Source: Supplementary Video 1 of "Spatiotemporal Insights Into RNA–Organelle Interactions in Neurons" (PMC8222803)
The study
This is a mini review, not a single experiment. It discusses how messenger RNAs are localized and translated in the dendrites and axons of neurons, how they may interact with organelles, and the single-molecule imaging methods used to study this.

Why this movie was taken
It illustrates live imaging of single mRNAs. β-actin mRNA carries MS2 stem-loops, which in this method are bound by a fluorescently labelled MS2 capsid protein (MCP). One greyscale panel with inverted contrast (signal dark on a light background) shows dendrites; discrete black dots are mRNA particles. No organelle marker is described and no stimulation is mentioned for this movie. 401 frames, 512 by 512 pixels; scale bar 10 µm. The frame interval and total duration are not given, no clock is printed, and the species, neuron type, fluorophore and which end of the dendrites lies toward the cell body are not stated.

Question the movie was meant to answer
How do individual β-actin mRNA particles behave over time in dendrites, and do they all behave alike?

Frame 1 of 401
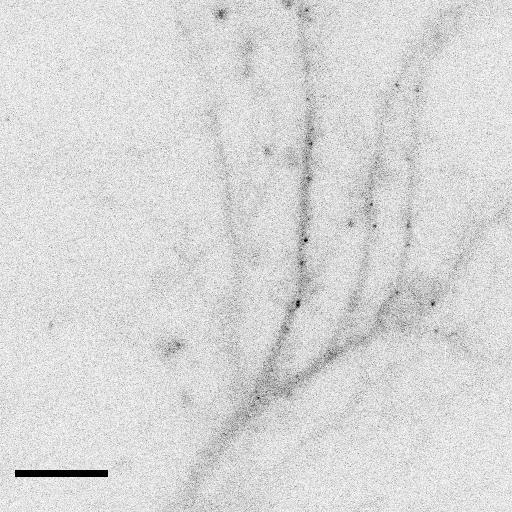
These neurons ship β-actin mRNA into their dendrites, so that actin, the main scaffold of spines, can be made far from the cell body. From other work, the transcript's 3′UTR zipcode recruits ZBP1, which helps package it into ribonucleoprotein particles and keep it translationally quiet; kinesin and dynein carry such particles along microtubules, and between runs they pause, diffuse or anchor. Here each mRNA carries MS2 stem-loops that gather many MCP molecules, so a particle stands out as a dot, while the faint fill of the dendrites is probably unbound MCP. The movie asks whether individual particles travel, jiggle or stay put, and whether neighbours share the same behaviour.

At the start, the β-actin particles are already well out in the arbor, so export and delivery began before filming. The most heavily loaded dendrite holds a string of particles, mostly a few micrometres apart, while neighbouring branches hold fewer. Particles differ in intensity: the strongest, near that dendrite's bend, is slightly elongated and may be two particles close together or one holding several mRNAs, although focus also affects intensity. Hazy spots between the dendrites probably lie in out-of-focus processes. One frame cannot separate moving from anchored particles, nor show which way the soma lies, though the thicker, converging trunk is a plausible proximal side.

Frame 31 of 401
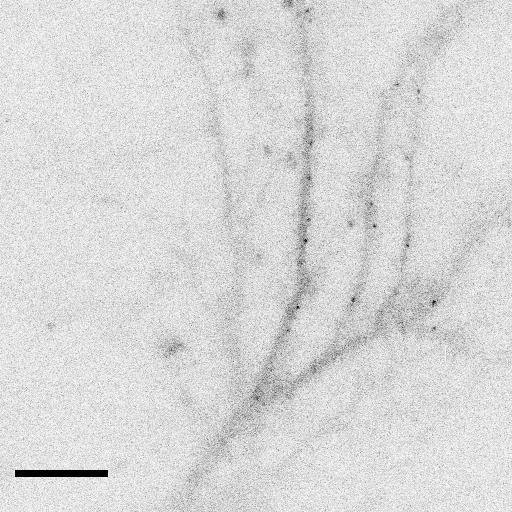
Β-actin mRNAs clearly differ in behaviour. Most hold position: several particles along the most heavily loaded dendrite, and the pair on its neighbour, scarcely shift, so they are probably tethered, perhaps to actin or another dendritic structure. One particle instead appears to travel from the oblique trunk branch into the middle dendrite, reaching a stretch that was empty at the start. It advances about 4 µm in each of two successive five-frame steps with no reversal seen, which fits motor-driven transport on microtubules better than diffusion. This run is away from the converging trunk, so outward if the trunk is proximal.

On the next dendrite, one particle drifts about 1 µm toward the upper arbor and returns, then is no longer separate from the neighbour below; they may have met, or it left focus. The strong particle at the bend becomes a smaller single dot early on, supporting two particles originally, though focus or bleaching could contribute.

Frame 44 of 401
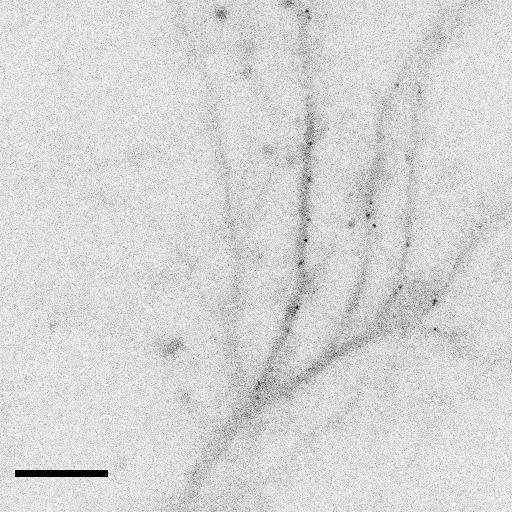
Β-actin mRNA now shows transport in both directions along neighbouring dendrites, beside particles that stay put. In the middle dendrite, the particle that entered from the oblique trunk branch keeps going for another 9 µm, about 0.7 µm per frame with no reversal seen, and now lies between two stationary particles. Such persistence strengthens the case for a motor on microtubules. The stationary pair within a micrometre or so has not moved, so being mobile depends on the particle's own motor or tether state rather than on that stretch of dendrite.

On the next dendrite, the merged particle stretches, then dims as a second particle appears below it and ends nearly 5 µm closer to the trunk. The two had therefore probably met without fusing permanently. Opposite runs could use kinesin and dynein; mixed microtubule polarity, known in mammalian dendrites, means direction alone cannot identify the motor.

The converging trunk also delivers mRNA outward. One particle climbs it at about 0.6 µm per frame and fades near frame 35. By frame 43 one stands just beyond the particle anchored at the base of the most heavily loaded dendrite, where that pace would bring it, so they are probably the same mRNA.

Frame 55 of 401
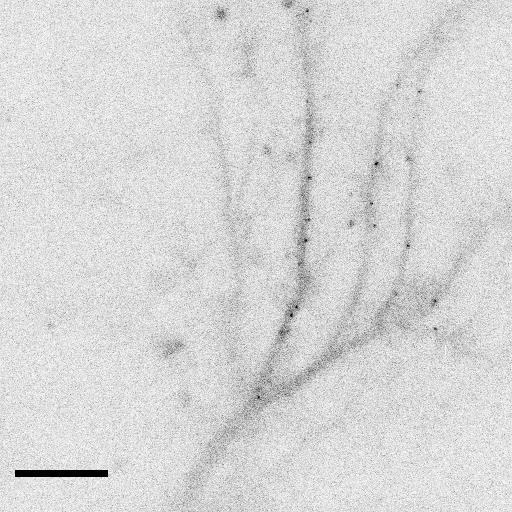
Β-actin mRNA transport goes straight past anchored mRNA in the same dendrite. In the middle dendrite, the travelling particle overlaps the upper stationary one, separates and continues, gaining about 5.5 µm over the interval (roughly 0.5 µm per frame, somewhat slower than before). Both stationary particles keep their places, so neither blocks nor captures it, as expected if the motor can use a free microtubule track in a wide shaft.

The second outward carrier, probably the one that climbed the trunk, leaves the anchored particle at the base of the most heavily loaded dendrite and moves about 6 µm up the branch at a similar pace. Similar speeds in two branches probably reflect the same kind of motor.

On the adjacent dendrite, the trunkward particle draws level with a resident near the branch point and stops beside it from about frame 45 to 51. It then leaves toward the trunk, about 1 µm clear by frame 54, while the resident stays. Such a pause beside a resident could be a brief tether or a motor that disengaged and restarted.

At the bend, two particles are now clearly resolved, so a close pair is anchored there.

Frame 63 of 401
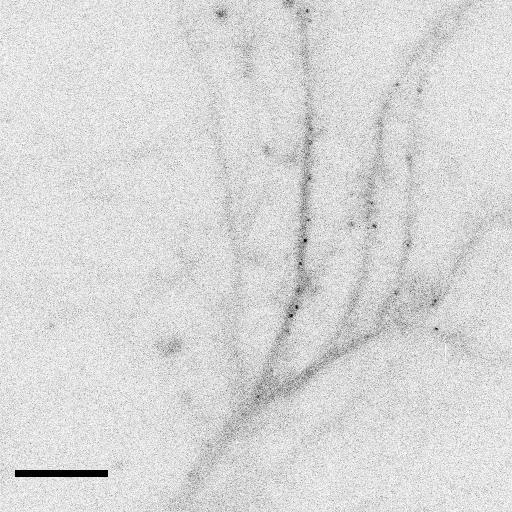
Β-actin mRNA again moves past anchored mRNA, now in the most heavily loaded dendrite. The carrier that climbed from the branch base reaches the pair at the bend, overlaps it, is briefly resolved as a third particle in a tight cluster, then emerges beyond it and away from the trunk. It covers nearly 5 µm overall at about 0.5 to 0.7 µm per frame, with little slowing beside the pair. Close passage therefore imposed no lasting stop, which fits a motor on a separate track better than binding to the residents. The pair holds its place, so the meeting neither freed it nor captured the carrier.

In the middle dendrite, the first carrier continues outward at about 0.5 µm per frame, unchanged, before becoming faint, perhaps because it left focus.

On the adjacent dendrite, the restarted trunkward particle runs about 4 µm through the branch point into the oblique trunk at about 0.5 µm per frame. The particle still near the branch point is the resident, which has kept its place. A trunkward run can thus stop beside a parked mRNA and resume alone.

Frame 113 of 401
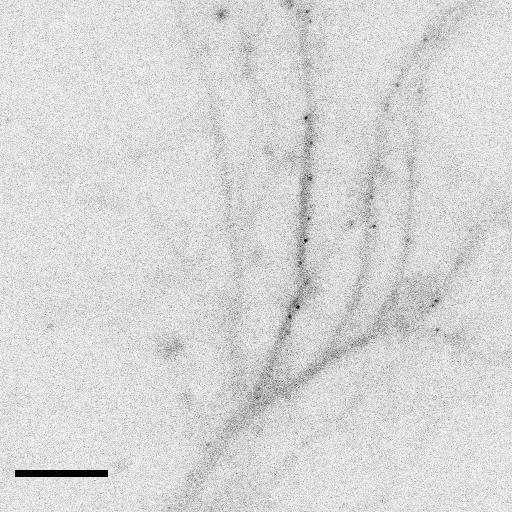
Β-actin mRNA is now mostly parked. Over this 50-frame stretch, the pair at the bend, most particles above it and those near the right-hand branch point hold within about half a micrometre, far less than a carrier covers in ten frames, so tethering is stable here.

The exceptions differ in scale. The carrier beyond the bend passes the next anchored particle, goes just under 1 µm beyond it by frame 69, then turns back. A fainter spot runs trunkward at about 0.7 µm per frame and reaches the bend near frame 78; it is probably the same mRNA, so direction can switch within a few frames. A third spot seen beside the upper bend particle afterwards may be this mRNA, now held there.

The particle in the oblique trunk keeps running trunkward and nears the junction with the converging trunk by about frame 95, though it is faint in places.

In the middle dendrite, the upper particle of the stationary pair shifts nearly 1 µm outward between frames 88 and 96, then stays; its neighbour does not move. It may have briefly detached and re-anchored, or its attachment site may have moved.

High on the most loaded dendrite, a particle creeps about 1.5 µm trunkward by frame 75, strengthens and then stays, so it relocated and re-anchored.

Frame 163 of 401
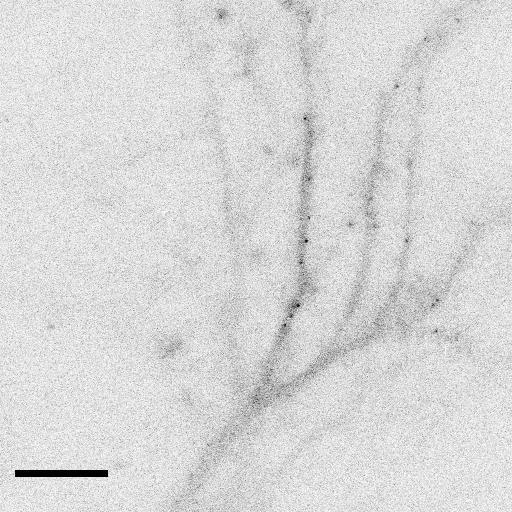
Β-actin mRNA is still being delivered onto a largely parked population, and now a carrier stops partway. A particle comes up the converging trunk, passes the anchored particle at the branch base near frame 120 and runs on into the most heavily loaded dendrite. It covers about 10 µm between frames 114 and 129, roughly 0.7 µm per frame and at least as fast as the earlier outward carriers. It then almost stops about 2 µm short of the bend pair, moving under half a micrometre through frame 160, before advancing about 1 µm more by frame 163. This particle therefore moves and rests in turn. Its motor may have disengaged, or the mRNA may have briefly tethered and then released; the frames cannot separate these.

The bend pair, the strong particle higher up and those near the right-hand branch point keep their places, so anchoring far outlasts this pause. Some parked particles, such as the lower one in the middle dendrite, look weaker, but bleaching or focus could explain that without mRNA loss.

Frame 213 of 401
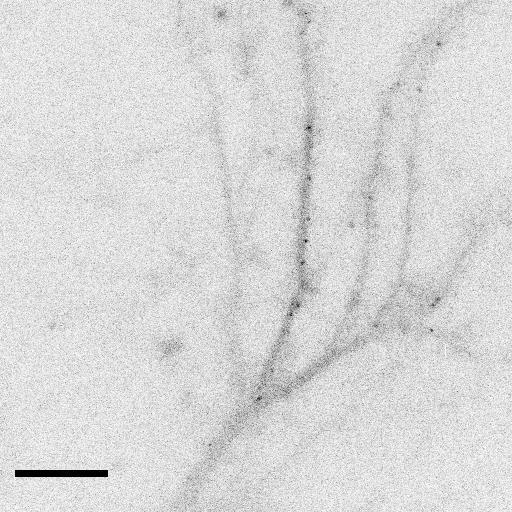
The β-actin mRNA that stalled below the bend resumes long-range transport, so the pause was reversible. In the most heavily loaded dendrite it passes the bend pair by frame 171, lies beside a parked particle at 180, overlaps another around 188, and has passed a fourth single one by 205. It covers about 22 µm in 50 frames with no reversal seen, at roughly 0.4–0.6 µm per frame except for a near-stop around frames 190–194. Such renewed one-way travel fits motor re-engagement or release from a brief tether. The bend pair and the single particles it passes stay put, so passing cargo did not release them.

The strong particle higher up leaves its site before the carrier reaches it. It moves about 1 µm trunkward between frames 195 and 200, then holds there but weaker, so it was relocated rather than lost. By frame 213 the carrier overlaps it.

At the branch base, the resident particle strengthens after frame 199 at its old site with no arrival seen, so a return to focus is likely. On the dendrite beyond the middle one, the lower particle weakens and slips just over 1 µm outward between frames 188 and 195, then stays.

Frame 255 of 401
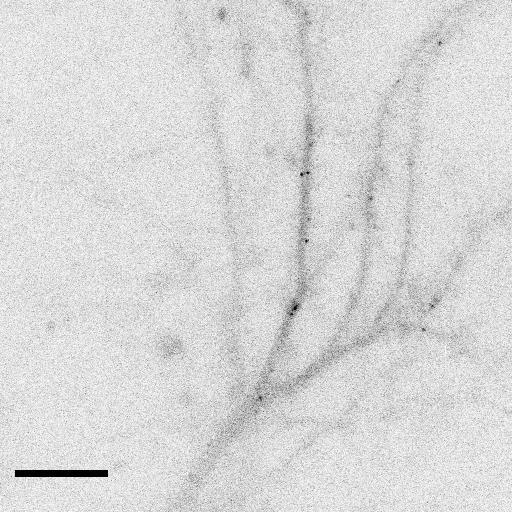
Β-actin mRNA now reverses and travels back toward the trunk along the dendrite it had just climbed. After frame 213 the outward carrier slows, gains nearly 3 µm more and turns around at about frames 225–230. It then runs trunkward about 7 µm by 253, near 0.3 µm per frame, and stops beside a parked particle. It can be followed through the turn, dimming there, so one mRNA has probably run outward, reversed and docked. That fits opposing motors on one particle, or a switch between microtubules of opposite polarity.

Parking also proves reversible. The single particle above the bend holds through about frame 243, then runs nearly 5 µm trunkward and reaches the bend pair by 253, where the cluster strengthens. A long-anchored mRNA can therefore be picked up and moved at ordinary carrier speed, about 0.6 µm per frame.

The lower particle near the right-hand branch point creeps just under 1 µm trunkward by 234, then stays. The branch-base particle remains anchored.

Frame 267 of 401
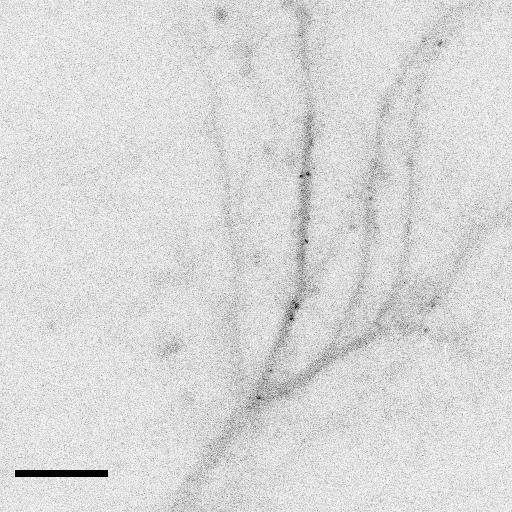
Β-actin mRNA is mostly at rest again, and the latest trunkward carrier has joined the parked population, at least for now. In the most heavily loaded dendrite, that particle stopped beside a stationary one, and the two stay side by side, shifting no more than about 0.3 µm over 12 frames. A moving carrier would cover several micrometres in that time, so its motor has probably disengaged or the mRNA has been tethered. A simple pause remains possible.

The cluster at the bend rearranges. By frame 263 it looks like about three close spots, as expected if the particle from above had joined the pair. The middle spot, probably that newcomer, holds until about frame 258 and then slips about 1 µm trunkward by 267, drawing level with the lower one while the upper one keeps its place. It moves in one direction, at a fraction of ordinary carrier speed. Slow or interrupted motor transport, or a moving attachment site, could explain this; confined jiggling fits less well.

The particles at the branch base, in the middle dendrite and near the right-hand branch point keep their places.

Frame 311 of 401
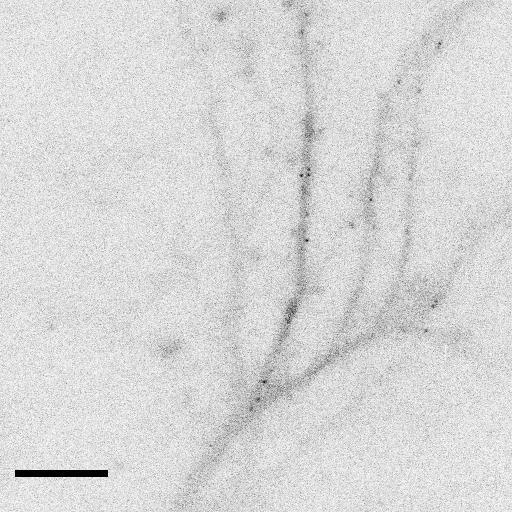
Β-actin mRNA leaves the bend toward the trunk, so parking there was temporary, and then turns back. The slowly slipping particle passes the lower bend member and keeps going trunkward for about 8 µm, at about 0.2 µm per frame, to just short of the branch base. It can be followed throughout, though faint in places. At frames 308–309 it reverses and starts outward again. Such long one-way movement fits slow or interrupted motor transport, or a ride on a slowly moving structure; a reversal could reflect opposing motors. At the bend a weak spot is still present around frame 309, and only diffuse signal at 311, so that site may be out of focus rather than empty.

A second particle sits about 1 µm trunkward of the anchored one at the base and is distinct by 282, perhaps newly delivered. Higher up, the side-by-side pair gains a third member. A weak particle about 3 µm further out leaves its place near frame 280–288 and creeps trunkward to the pair by about 304. Such gathering may mark shared docking sites. The particles near the right-hand branch point remain anchored.

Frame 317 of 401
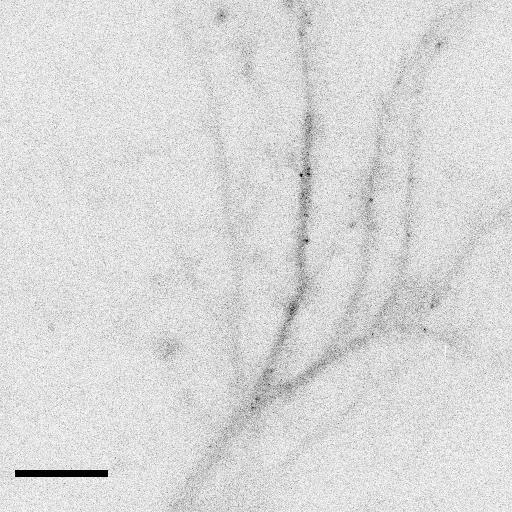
The β-actin mRNA that turned back near the base of the most heavily loaded dendrite keeps creeping outward, so arrival there did not commit it to the trunk. It moves about 1.4 µm up the branch in small same-direction steps until frame 316–317, when it overlaps a faint particle parked there and the two cannot be told apart. At about 0.26 µm per frame it is slower than most outward carriers, and close to its own pace on the way down. Slow or interrupted motor transport could explain this, as could an attachment site being pulled along the shaft. It also weakens as it goes, more likely from defocus than mRNA loss. The two particles just trunkward of it stay within about 0.3 µm, so the whole branch has not drifted.

At the bend, a compact spot re-emerges from the haze by frame 315. At least one mRNA had therefore probably stayed there, partly out of focus.

The threesome higher up, the single particle below it and those near the right-hand branch point remain anchored.

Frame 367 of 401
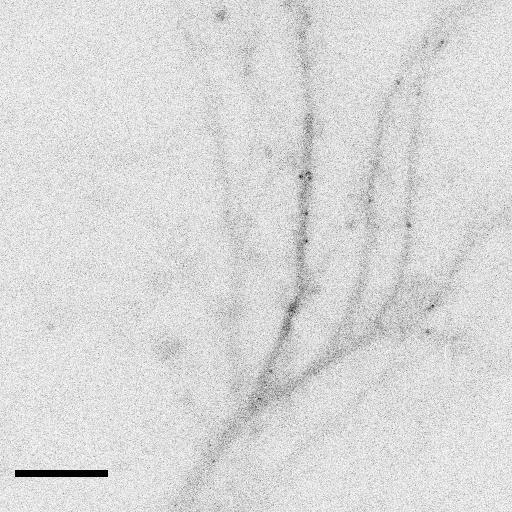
The β-actin mRNA in the dendrite beyond the middle one is joined by a trunkward carrier that then parks. A faint particle high on this branch holds until about frame 320, then strengthens and runs nearly 5 µm trunkward by 333, about 0.4 µm per frame on average, like earlier carriers. It then stays within about half a micrometre through 367, roughly 1 µm short of a weak resident that is only intermittently visible. Stopping so close to a resident mRNA suggests a shared docking region, though it could be chance.

In the most heavily loaded dendrite, the slow particle that had turned back near the base separates from the faint parked one and continues outward. It gains nearly 5 µm by frame 345, at about 0.2 µm per frame, and stops just below the bend, where it dims. One mRNA has thus crept down toward the trunk and back up the same branch at a similar pace, which points to one slow carrier or structure used both ways.

At the branch base one particle holds, and its lower partner stays too, though weak.

The threesome, the single particles below it and those near the right-hand branch point remain anchored, so parking still dominates.

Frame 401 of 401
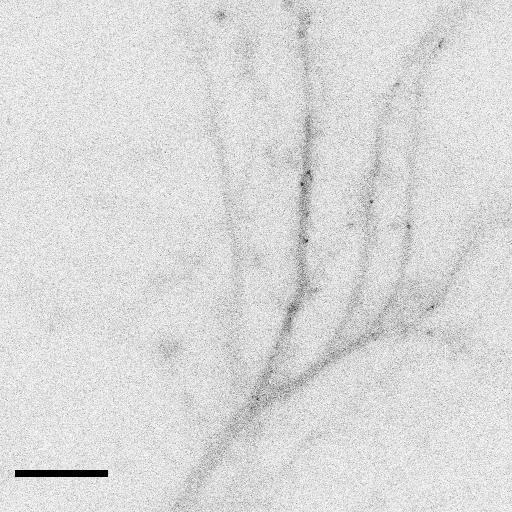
Β-actin mRNA ends the movie mostly parked, with small local rearrangement and no long run that I can follow. In the threesome on the most heavily loaded dendrite, one member slips about 0.9 µm trunkward around frames 383–387 and then holds, while its neighbours stay. Side-by-side mRNAs are therefore not locked into one complex. Brief release and re-tethering could explain the step, as could a shifting attachment site.

In the dendrite beyond the middle one, a distinct second particle appears at frame 384 about 1 µm trunkward of the parked carrier, where the weak resident had been, then fades again. That makes a resident drifting through focus more likely than its permanent loss, though a passing mRNA is possible. The upper single particle below the threesome weakens in place. At the branch base both particles remain, and a weak, stationary dot further down the trunk fades in place, so neither gives evidence of mRNA leaving the branch.

Across the movie, individual mRNAs clearly differ: most rest for long periods, a few travel either way, and some switch between these states or reverse.

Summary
Neurons send β-actin mRNA into dendrites, where actin can be made locally. From other work, kinesin and dynein carry these particles along microtubules, with pauses or tethering between runs. At frame 1, particles are already spread through the arbor. By frames 31–55, one carrier runs along the middle dendrite away from the trunk at about 0.5–0.8 µm per frame, passing a parked mRNA, while another moves trunkward nearby, pauses beside a resident and restarts. A second outward carrier, probably from the trunk, passes the pair at the bend of the most loaded dendrite by frame 63, then probably turns back to the bend by 78. Most particles then hold position. Another carrier climbs from the trunk, stalls below the bend (130–160), travels about 22 µm outward by frame 213, reverses near 225–230 and parks beside a resident by 254. A long-parked particle runs down to the bend (243–253). A particle, probably the same one, then creeps on trunkward to 308, reverses and creeps back up to just below the bend by 345. A third particle joins the upper pair by about 304, and another trunkward carrier parks in the dendrite beyond the middle one by 333. The movie ends with mostly parked particles and small local shifts.

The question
The movie largely answers this in kind, but not in absolute time. It clearly shows that β-actin mRNA particles do not all behave alike. Most are parked: one particle about 7 µm beyond the bend holds its place in every frame. A few run in either direction (31–63, 114–129, 161–213, 230–253). Some switch state: one stalls, restarts, reverses and parks (114–254), and another is parked until 243 and then moves. This run-and-rest pattern, in both directions, agrees with β-actin mRNA tracked in cultured hippocampal dendrites [PMC10946522]. The movie does not give true speeds or dwell times, because the frame interval is unknown. It cannot assign kinesin or dynein, or define outward with certainty, because polarity is not marked. Defocus, bleaching and crossings also break some tracks.

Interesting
1. Carriers pass some parked mRNAs (55, 63, 169–205), yet others stop within about 1 µm of residents (45–51, 254, 304, 333). Selective docking sites could explain this, perhaps near spines or organelles. Confidence is low to moderate; chance is possible. Test: compare many stopping positions with randomised ones while imaging spine, actin and organelle markers.

2. The mRNA leaving the bend moves at about 0.2 µm per frame toward the trunk (267–308) and at about the same pace back (309–345), well below most carriers at 0.4–0.7. It might ride a slowly moving structure, as RNA granules can ride lysosomes [PMC6890474], or have an intermittently engaged motor. I am fairly sure of the slow round trip, not of its cause. Test: co-image lysosomes and mitochondria with faster sampling, and acutely inhibit dynein.

3. One carrier nearly stops for about 30 frames, then resumes in the same direction (130–161), but later turns around within a few frames (225–230). A brief tether could preserve direction, whereas a turn may need opposing motors or a change of microtubule. I am fairly sure of the pause and the turn, not their causes. Test: image growing microtubule ends alongside mRNA, acutely disrupt actin, and add a translation reporter to see whether pauses coincide with protein synthesis.

